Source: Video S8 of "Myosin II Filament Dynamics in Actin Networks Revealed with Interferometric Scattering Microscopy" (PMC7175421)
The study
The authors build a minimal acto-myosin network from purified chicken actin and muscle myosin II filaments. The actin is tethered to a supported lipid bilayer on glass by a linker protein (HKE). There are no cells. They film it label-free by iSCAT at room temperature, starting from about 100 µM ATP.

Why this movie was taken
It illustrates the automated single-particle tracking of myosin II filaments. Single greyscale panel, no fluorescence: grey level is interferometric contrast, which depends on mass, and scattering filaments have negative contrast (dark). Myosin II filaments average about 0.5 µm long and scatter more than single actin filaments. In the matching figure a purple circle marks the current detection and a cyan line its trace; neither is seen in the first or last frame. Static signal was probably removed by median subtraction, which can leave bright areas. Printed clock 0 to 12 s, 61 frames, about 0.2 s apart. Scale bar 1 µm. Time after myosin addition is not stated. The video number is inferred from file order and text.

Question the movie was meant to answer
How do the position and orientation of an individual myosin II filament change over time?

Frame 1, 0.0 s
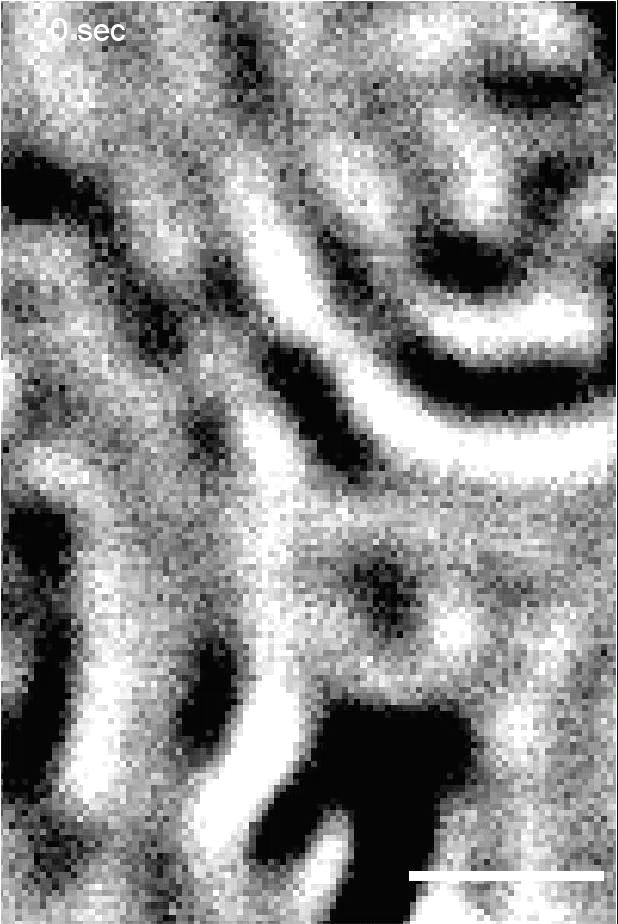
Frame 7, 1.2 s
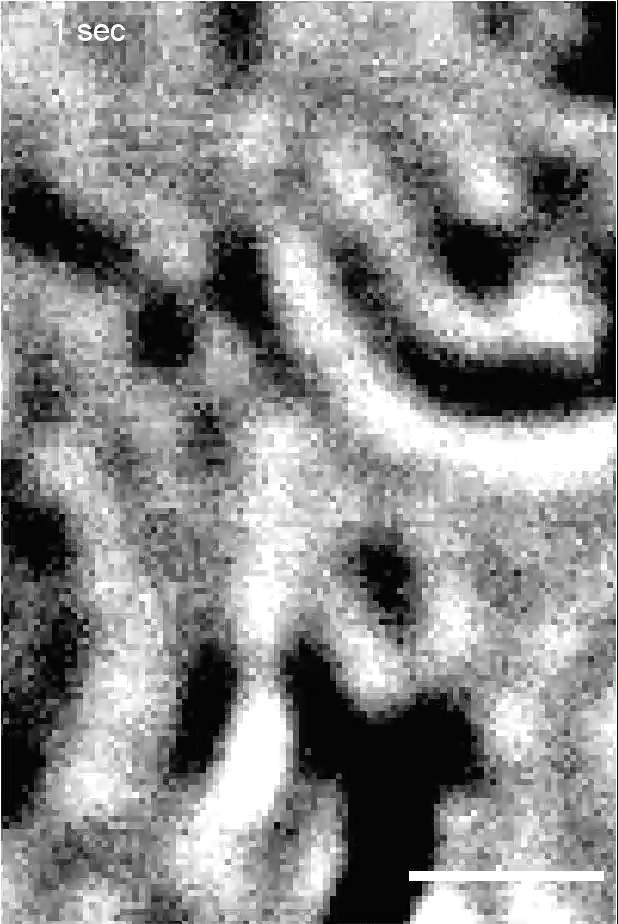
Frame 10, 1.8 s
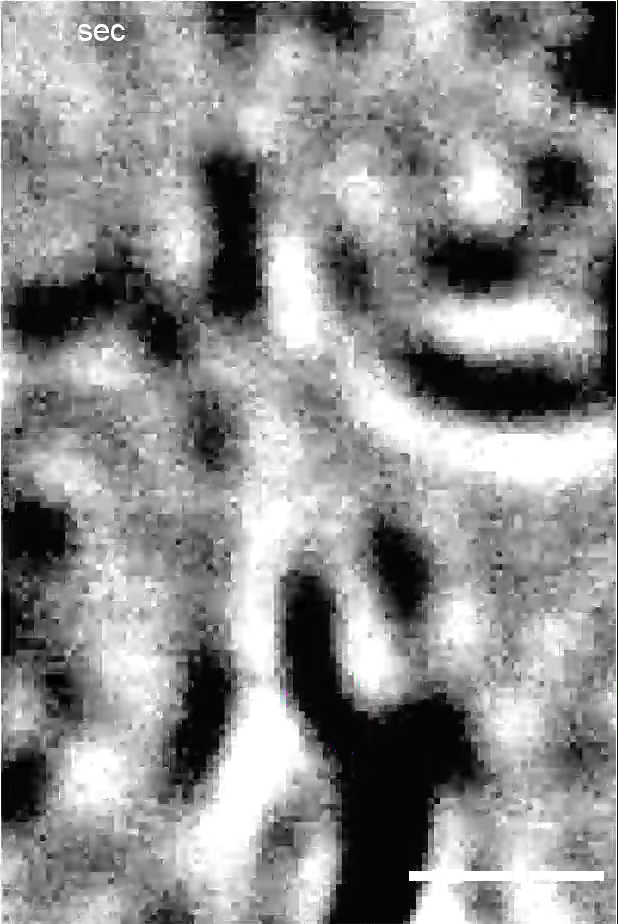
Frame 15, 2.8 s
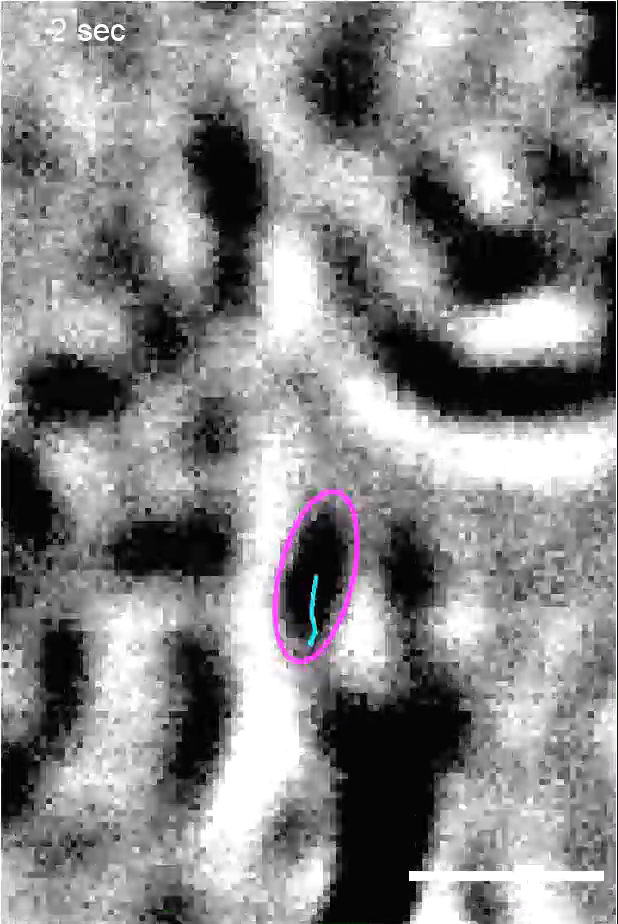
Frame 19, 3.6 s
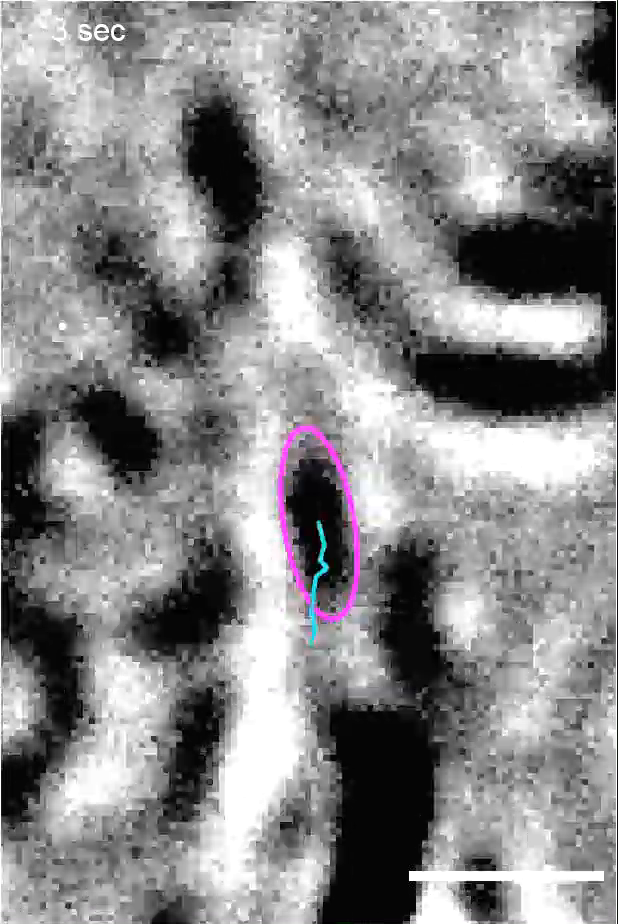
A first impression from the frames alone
Two filaments lengthen, lose their rear and turn upright at the same bend, about 5 s apart. Seen: the central filament occupies this stretch at 0.6 s as an oblique rod of about 1 µm. Its rear then fades and a shorter, steeper body emerges ahead by 1.2–1.6 s. The tracked filament is compact until 5.4 s, lengthens at nearly the same place and angle at 5.8–6.0 s, then becomes short and near upright by 6.4 s. Known: a myosin filament backbone should not stretch this much. Inference: the place may impose the sequence. The front could engage a crossing actin while the rear is lifted or tilted, or a weak scatterer resident at the bend could add to each passing rod. The notes treated the two episodes separately, and the repeat favours a local cause over chance overlap with another myosin.

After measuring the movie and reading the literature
Apparent lengthening of myosin rods at one bend
Two myosin filaments following one curved route each seem to lengthen abruptly at the same bend, most likely because a neighbouring object and a bright patch in the processed image distort where their front appears, although a small extra length in the second filament is left unexplained.

Two myosin filaments travel one curved route through this film. The first reader saw both lengthen, lose their rear and turn upright at one bend. In 2 of 2 moving rods the front does leap over the same stretch: 2.19 to 2.56 um along the route at frames 1-2, and 2.20 to 2.56 um at frames 28-29, while the rears hardly move. The tracked rod's leap is its only front step above 0.25 um in 16 and holds at 4 of 4 thresholds; the central rod's is abrupt at 2 of 4.

The rest is weaker. Only 1 of 2 rods leaves a fading tail; the tracked rear walks on steadily. The central rod is long again, about 0.95 um, once upright. Both turn along the curve of the route.

My first reading, one resident object that both rods run into, did not survive its test. It fits the first passage: a separate dark body is resolved ahead of the rod at frame 1 and fuses with it, and a piece splits off at frame 19. Before the second passage that spot is nearly empty. Adding its residual darkness to an unchanged rod moves the front by at most 0.05 um.

The same test shows what the display can do. A bright gap just before the spot hides an entering front and later releases it: an unchanged rod would appear stuck at 2.13 um and then leap to 2.57 um. Such a gap may come from median subtraction or a side-lobe; that is inferred. This prediction also has misses. It puts the leap at frame 31 rather than 29, and the observed front stays 0.12-0.17 um ahead of the unchanged rod in frames 29-33. Changing background, an arriving body, or a tilted or captured front could give this. Clipped pixels, up to half of a rod, prevent a mass balance.

In Video S7 a rod likewise looks longer when it touches a faint body, and length rises above 0.2 um are common by crude segmentation with no bend.

I conclude that the leap is seen, but the lengthening is mostly apparent, about 70% likely. The cause of the remaining excess is untested. The source plots this track, including what appears to be the same displacement burst and the final arrest, and sketches tilting and cross-linking modes, without discussing the bend. Pausing at actin intersections is already reported for nonmuscle myosin 2B filaments. The claim covers two rods at one place in one film. Raw images and labelled actin would decide it.

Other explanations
1. One resident scatterer explains both passages (about 15%; was my first choice). For: resolved at frames 1 and 19-20. Against: only a faint dip (105-121 vs background 153) before passage 2, and too weak in the superposition test; at its frame 14-19 strength it would over-fuse. A body that returned at frame 29 cannot be excluded.
2. Front captured by a crossing actin, or a tilted rod landing flat (about 12%). For: the 0.12-0.17 um excess, the slowing front, the tracked rod parking here; Fig 4C draws angular fluctuation and cross-linking as binding modes. Against: no crossing actin visible, no abrupt loss of the tracked rear, and the central rod moves on.
3. Real backbone stretching (<1%): not needed.
4. Chance overlap with unrelated myosin (about 2%): two jumps at the same place disfavour it, though the 0.01 um agreement partly reflects the gap fixing the threshold crossing.

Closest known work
PMC5829915 (opened by keyword), nearest: nonmuscle myosin 2B filaments often pause at an intersection of two actin filaments, then continue or switch; with methylcellulose several accumulate at intersections. Same: successive filaments held at one place. Differs: other myosin, labelled actin, no apparent length change. Left as new: only an uncertain 0.12-0.17 um transient excess in one muscle filament.
PMC7175421 (opened; source): same track and arrest, no lengthening or shared-site claim.
PMC5461480 (opened by keyword): myosin Va liposomes go straight, turn or terminate at actin intersections; different motor and cargo.
PMC3545444 (opened by keyword): muscle myofilaments, median 560 nm, on membrane-bound actin; leading- and trailing-end roles; no merging or bend effect in passages read.

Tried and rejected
Resident-only explanation for both passages: too weak in passage 2. Static-background-only explanation: jump predicted two frames late and a 0.12-0.17 um excess left. The test assumes linear addition on clipped, smoothed display grey and a template from frames 21-25, and could not be run for passage 1, which lacks earlier frames. Segmented areas failed where rods fused. Strip-integrated dark signal (108, 120, 143 in frames 28-30; 116, 134, 147 in frames 1-3) is inconclusive because of clipping and side-lobes. In Video S7, segmentation length rose by more than 0.2 um between consecutive detections 22 times in 177 (right rod) and 10 in 136 (left rod), at no marked bend, so such rises are not special to this site by that cruder measure, which includes object switches. The original median image cannot be rebuilt from a clipped 12 s crop.

